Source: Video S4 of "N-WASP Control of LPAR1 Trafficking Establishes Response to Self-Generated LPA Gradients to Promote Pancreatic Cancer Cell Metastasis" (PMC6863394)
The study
The authors use mouse pancreatic ductal adenocarcinoma cells with or without N-WASP, a protein that promotes branched actin assembly, and test what it does in the cells' response to lysophosphatidic acid (LPA), a signalling lipid found in serum.

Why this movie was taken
To follow the LPA receptor LPAR1 in living cells after LPA is given. Both panels show NKPC tumour cells (N-WASP deleted) transfected with LPAR1-mCherry, plated on fibronectin and serum-starved overnight. Left, 15G: cells expressing GFP only, so lacking N-WASP. Right, 15N: cells rescued with GFP-N-WASP. Only LPAR1-mCherry is displayed, in inverted contrast: darker means more receptor. Confocal time-lapse, one frame per minute for 90 min; the printed clock runs from 00:00:00 to 00:01:30, read as days:hours:minutes. The paper treats 0 min as unstimulated; the exact moment of LPA addition is not stated. Scale bar probably 20 µm (value from the matching figure).

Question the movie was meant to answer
Where is LPAR1 in the cell over time after LPA stimulation, and does this differ between cells with and without N-WASP?

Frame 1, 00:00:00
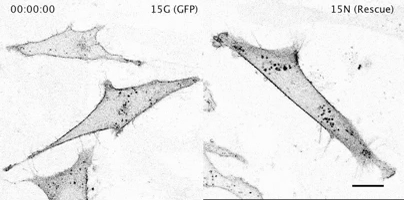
LPAR1 is a G-protein-coupled receptor that sits in the plasma membrane and senses LPA, which drives Rho-dependent contractility and chemotaxis. In other work, LPA-bound LPAR1 is taken up mainly through clathrin-coated membrane, then recycled to the surface or sent to lysosomes; a clear loss from the surface took 20–30 min in one study (PMC4608732). N-WASP activates the Arp2/3 complex. In other cells that branched actin turns over flat clathrin plaques rather than ordinary pits, and N-WASP knockdown impaired LPAR1 uptake (PMC5511353); actin also helps endosomes sort cargo for recycling. Comparing these tumour cells without N-WASP and with it restored asks which of these receptor steps, if any, needs that actin.

At time zero, taken as unstimulated after overnight starvation, both cell types hold much of their LPAR1 at the surface: it traces a thin, nearly continuous line along the spindle-shaped cells and extends into fine protrusions, either filopodia or retraction fibres. Both also already contain receptor-rich puncta. In the rescued cell these cluster on either side of a smooth central region, probably the nucleus, and toward both tips. In the main N-WASP-null cell they are mostly smaller and scattered around mid-cell; the smaller null cell already holds a hazy central patch. They are probably endosomes or lysosomes, reflecting basal turnover or overexpression, so LPA's effect must be judged against this existing pool. With so few cells, the initial difference could be cell-to-cell variation.

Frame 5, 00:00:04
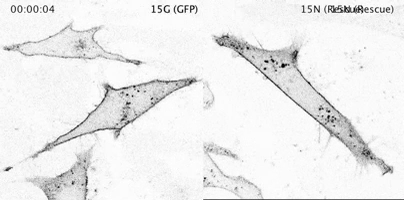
Neither cell type has yet pulled a clear excess of LPAR1 off its surface. Over these four minutes the receptor still outlines the N-WASP-null and rescued cells alike, including the long taut edges of the rescued cell, and no new wave of puncta appears beneath the membrane. Either LPA has only just reached the cells, or uptake is still too small to show against the existing internal pool.

That pool is mobile. In the rescued cell, the puncta between the nucleus and the upper end regroup from minute to minute but stay clustered in the same region, as expected of endosomes or lysosomes shuttling on microtubules. The null cells' puncta also shift without a clear gain.

The rescued cell's looped membrane folds at its upper tip collapse into a narrower end. In the main null cell the upper corner narrows to a point, and the strand leading to its end bead becomes thinner, while by 00:00:04 the broader part of the tail has begun to swell where it meets that strand. This could be early LPA-driven, Rho-dependent contraction, or ordinary ruffling and tail turnover.

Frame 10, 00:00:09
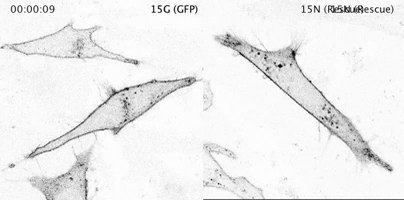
The main N-WASP-null cell is remodelling its shape while keeping LPAR1 on its surface. Its upper corner steadily pulls in and flattens, leaving a tuft of receptor-lined threads that are probably retraction fibres still stuck to fibronectin. Over the same minutes the swelling travels outward along its thin tail, and the tail refills into a broader process with the receptor still tracing both edges. Contraction of the cell body may be squeezing cytoplasm into the tail, which would fit LPA-driven Rho activity, but ordinary adhesion turnover could do the same.

Receptor sorting still shows no clear split between genotypes. The null cell's puncta draw into a narrower band across mid-cell, probably beside the nucleus. The rescued cell's upper cluster loosens, with some puncta shifting toward the tip, and its opposite tip draws into a narrow finger, yet its long edges stay strongly outlined. This looks like redistribution of existing vesicles rather than a new wave of uptake.

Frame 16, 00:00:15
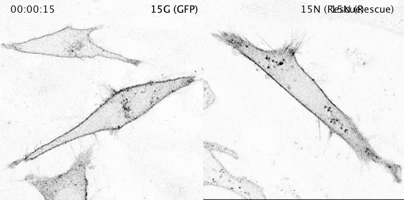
The rescued cell begins protruding at its lower tip. A narrow process until about 00:00:11, the tip flares into a small fan at 00:00:12–00:00:13, which then enlarges and elongates away from the cell body. LPAR1 lines the fan, so the new membrane carries receptor. It is probably a lamellipodium or ruffle built by Arp2/3. In most cells WAVE, rather than N-WASP, drives such sheets, so the fan need not reflect the rescue. It could be an early response to LPA or spontaneous exploration.

Puncta along the neck behind the fan become sparser. They may have moved, fused or delivered receptor to the surface, but they could also have left the focal plane. The vesicles beside the presumed nucleus only regroup into tighter clusters.

The null cell also extends: its refilled tail advances along its thin trailing strand and joins the bead at the end. Its edge keeps its LPAR1 and its mid-cell puncta show no clear gain, so net internalization is still not evident in either genotype.

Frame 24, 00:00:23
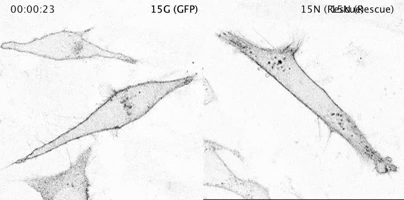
The rescued cell replaces its first protrusion with a more active front. The pointed fan shrinks back by about 00:00:18 as a broad, thin lobe spreads beside it, and strongly labelled edges then curl into arcs and small rounded lobes. These are probably membrane ruffles, where folded membrane makes LPAR1 look denser. Blebs are possible, and no macropinosome is clearly seen to close.

Its puncta spread along the neck between the nucleus-side cluster and the tip, and by 00:00:22–00:00:23 many lie just behind the ruffles. Vesicles are probably travelling outward, perhaps to recycle receptor to the front, but local uptake could also supply them. This refilling makes the earlier thinning there look like transient vesicle movement.

The smaller N-WASP-null cell does the opposite: it draws in its two upper horns and becomes a smoother spindle, leaving a thin thread behind, while its central receptor gathers into a tighter patch. Loss of adhesion or LPA-driven contraction could cause this. In the main null cell, puncta thin out on the side away from the tail while the central band remains, and the tail loses its end bead and starts to shorten. Both genotypes keep LPAR1 along their edges, so the clearest contrast so far is in vesicle position and protrusion, in very few cells.

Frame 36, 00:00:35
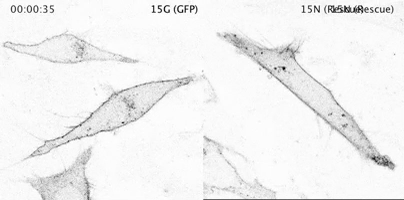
The rescued cell folds its ruffling front down into a compact, receptor-dense tip. The rounded lobes persist until about 00:00:33, longer than most single ruffles, so they are probably repeated ruffling or blebs. By 00:00:35 they have collapsed, and the dense LPAR1 there could be crumpled membrane, packed vesicles or both. Puncta string along the neck at 00:00:31–00:00:33, then thin out, leaving a few large ones on each side of the presumed nucleus. Vesicles may be fusing or returning inward, but this is not a clear gain in internal receptor. A second rescued cell, partly in view, draws one process down to a thin fibre, so retraction is not confined to the null cells.

The main N-WASP-null cell shortens its tail, leaving thin fibres behind, and the end broadens into a spearhead. From about 00:00:31, scattered puncta appear in its tail-side half while the mid-cell band becomes more diffuse. This could be the first modest uptake, or dispersal of older vesicles. LPAR1 outlines have faded to about 60–70% of their starting signal in both genotypes, close to the fall in each main cell as a whole. That is what bleaching would do, so receptor loss from the surface is unproven.

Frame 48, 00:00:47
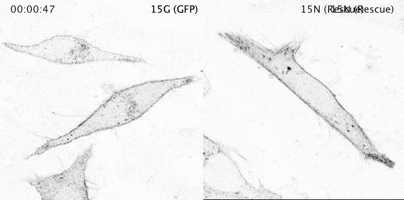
The rescued cell keeps a large LPAR1 vesicle rather than visibly adding to its internal pool. On one side of the presumed nucleus, one large punctum persists throughout, and by 00:00:47 small neighbours lie against it. This fits endosomes docking or fusing, perhaps at a late endosome or lysosome; a separate pair of puncta stays nearer the upper end. On the other side, the puncta drift as a loose group toward the tip, and only a few distinct ones remain. The tip stays receptor-dense and flattens into a narrow strip without ruffling again, so that protrusive burst has stalled.

The main N-WASP-null cell keeps its mid-cell band, and distinct puncta keep turning up along its tail, increasingly in the outer part, while the tail itself goes on shortening. Vesicles are probably moving outward there, so outward traffic does not obviously need N-WASP. In the smaller null cell, puncta spread from a compact band into a broader central cluster. That cluster holds its signal while the outline fades by about a sixth, so a growing share of the visible receptor is internal. Bleaching alone should dim both, but focus drift as the cell rounds could mimic the shift. Both genotypes still outline their edges with LPAR1, so neither shows wholesale receptor loss from the surface.

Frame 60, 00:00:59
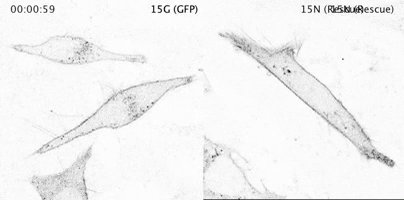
LPAR1 vesicles are being moved around in both genotypes while the receptor still outlines the cells, so net uptake remains unproven. In the rescued cell, small puncta stand as a short row between the large one and the upper end at about 00:00:53–00:00:57, then sit closer to it. The row includes the pair that already lay nearer the upper end, so it does not show whether the neighbours docked earlier fused or let go. Distinct puncta on the other side of the presumed nucleus become scarce, and the tip stays dense without ruffling. The second rescued cell gathers receptor-rich puncta along one side of its nucleus, so a juxtanuclear cluster can form with N-WASP present.

In the main N-WASP-null cell, a few puncta appear in the tail at 00:00:55 and seem to shift outward by 00:00:59, probably on microtubules. Long-range vesicle movement therefore seems possible without N-WASP. The tail slims, while the smaller null cell retracts one tip, probably by contraction or adhesion release, and its central cluster loosens and dims slightly.

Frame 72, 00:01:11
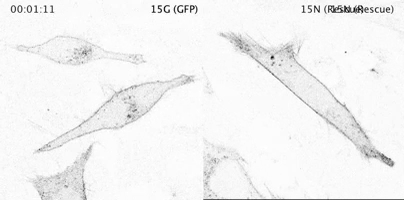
In the rescued cell, the large LPAR1 vesicle moves as part of a group. It barely shifts until about 00:01:04, then travels roughly 10 µm away from the presumed nucleus toward the upper end, mostly between 00:01:05 and 00:01:09, with smaller puncta close by. The cell outline hardly changes, so this is internal transport. Net progress, about 2 µm per minute, is far slower than a continuous motor run on microtubules, so the vesicles are probably making stop-and-go or opposed movements, or following a shift of the nucleus or centrosome. The companions remain distinct, arguing against wholesale fusion.

The main N-WASP-null cell loses most distinct puncta from its tail, while its mid-cell band resolves into fewer, denser spots by 00:01:09–00:01:11. Endosomes may be clustering or fusing there, so such consolidation need not require N-WASP. The smaller null cell also begins to pull its loose central cluster together from about 00:01:06, and the cluster becomes receptor-denser although its outline keeps fading. In the second rescued cell the opposite happens: its juxtanuclear puncta disperse and fade, though focus may contribute. LPAR1 still lines the main cells of both genotypes, without clear net internalization in them.

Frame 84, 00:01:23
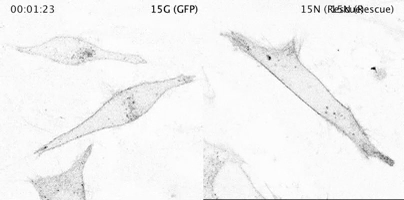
The main N-WASP-null cell delivers LPAR1 vesicles down its tail. A dense punctum with a smaller companion shows up partway along the tail at 00:01:15, probably arriving from the mid-cell band or from another focal plane. It covers roughly 28 µm, about 13 µm of it in the first minute, and is near the tip by 00:01:18–00:01:19, where it stays. A run in one direction followed by arrest fits kinesin transport toward microtubule ends and then capture or docking. This strengthens the case that N-WASP is not needed for long-range vesicle movement. The receptor could be recycled at the tip, but no fusion with the surface is visible.

The smaller null cell concentrates its LPAR1 further into one compact patch beside the presumed nucleus. The patch regains its starting density while the outline fades, as expected if receptor is held in a recycling compartment or the Golgi region, though cell rounding or focus could contribute.

In the rescued cell, the large vesicle's companions remain distinct until 00:01:21, then are mostly gone by 00:01:23. They may have merged with it, dispersed or left focus. Beyond the presumed nucleus, distinct puncta return from about 00:01:21, so their earlier scarcity was temporary. The main cells keep their LPAR1 outlines, so net internalization remains unproven in them.

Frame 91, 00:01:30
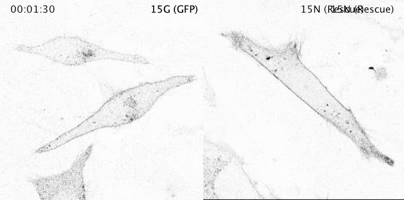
The rescued cell is still cycling LPAR1 vesicles around its large one. Small puncta reappear between it and the presumed nucleus at 00:01:24–00:01:25, first as a short row, and by 00:01:29–00:01:30 the remaining ones lie nearer the cell edge. More puncta return toward the upper tip. Their earlier loss was therefore probably dispersal or defocus rather than merging. At 00:01:30 the large vesicle is drawn out toward a small neighbour, perhaps docking or tubulating, but one frame cannot settle it.

In the main N-WASP-null cell, the dense punctum at the tail tip fades after about 00:01:24, leaving weaker spots nearby, so its arrest was brief. It may have split, recycled or left focus. The mid-cell vesicles persist, densest at one end of the band. The smaller null cell ends with its receptor packed into its tightest juxtanuclear patch.

After 90 minutes, the main cells of both genotypes still outline their edges with LPAR1 and move it internally. Only the smaller null cell shows a clear shift: its patch is as dense as at the start, while its outline is down to about 40%. Balanced uptake and recycling could hide turnover differences elsewhere, so these few cells neither establish nor exclude a role for N-WASP there.

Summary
LPAR1 senses LPA at the plasma membrane, and its supply there depends on the balance of endocytosis, recycling and degradation. At 00:00:00 both genotypes carry receptor along their edges and in internal vesicles. Neither shows a synchronous wave of uptake afterwards.

The rescued cell, with N-WASP restored, protrudes at its lower tip from about 00:00:12 and ruffles there until about 00:00:33. The front then collapses into a compact, receptor-dense tip that persists to the end. Its two vesicle clusters dwindle to a few puncta and one large vesicle, which travels about 10 µm at 00:01:04–00:01:10. A second rescued cell, partly in view, gathers puncta beside its nucleus around 00:00:51–00:01:06, then disperses them.

The main N-WASP-null cell pulls in its upper corner by 00:00:09, refills and later shortens its tail, and sends vesicles along it at 00:01:15–00:01:19. Its mid-cell vesicles remain. The smaller null cell retracts its upper horns by about 00:00:25; its central receptor tightens, loosens around 00:00:48–00:01:06, then packs into a dense juxtanuclear patch by 00:01:30. LPA may drive some of these shape changes, but no unstimulated control is shown.

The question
The movie answers partly. LPAR1 stays at the surface and in moving vesicles for 90 minutes in both genotypes. The outlines do not separate them clearly: edge signal falls to about 40% of its start in the main rescued cell and to about 33–40% in the two fully visible null cells, and these three cells as a whole fade to roughly half, as bleaching would produce. In the main cells of both genotypes, internal receptor fades about as much as the outline. Only the smaller null cell differs: its central patch is as dense at 00:01:30 as at the start while its outline fades, so its visible receptor shifts inward. This would fit N-WASP helping to return receptor to the surface, but recycling itself is not seen, and in other cells N-WASP loss impaired LPAR1 uptake instead (PMC5511353). One cell, rounding, focus, unequal starting pools and the unstated time of LPA addition prevent a firm conclusion. Surface-to-internal ratios across many cells are needed.

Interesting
1. The smaller null cell ends with LPAR1 packed beside its nucleus (00:01:06–00:01:30), while the second rescued cell forms such a cluster and then disperses it (00:00:51–00:01:23). Without N-WASP, receptor may stall in a recycling compartment or the trans-Golgi. The accumulation is clear but confidence in the cause is low, because the main null cell does not do it. Co-imaging Rab11, Golgi and LAMP1 markers, with a surface-label recycling assay, would test this.

2. The rescued cell's tip stays receptor-dense long after ruffling stops (00:00:35–00:01:30): it barely fades until late while the cell as a whole halves, so it goes from slightly above the cell average to about 2.5 times it. It could be folded membrane or a vesicle store that biases LPA sensing. A general membrane marker with volume imaging, or a surface-only LPAR1 label, would separate these.

3. A vesicle appears to travel about 28 µm down the null cell's tail in 3–4 min (00:01:15–00:01:19), so long-range transport probably does not require N-WASP. Confidence is moderate, because one-minute sampling makes identity uncertain. Faster imaging with labelled microtubules and brief nocodazole treatment would test it.

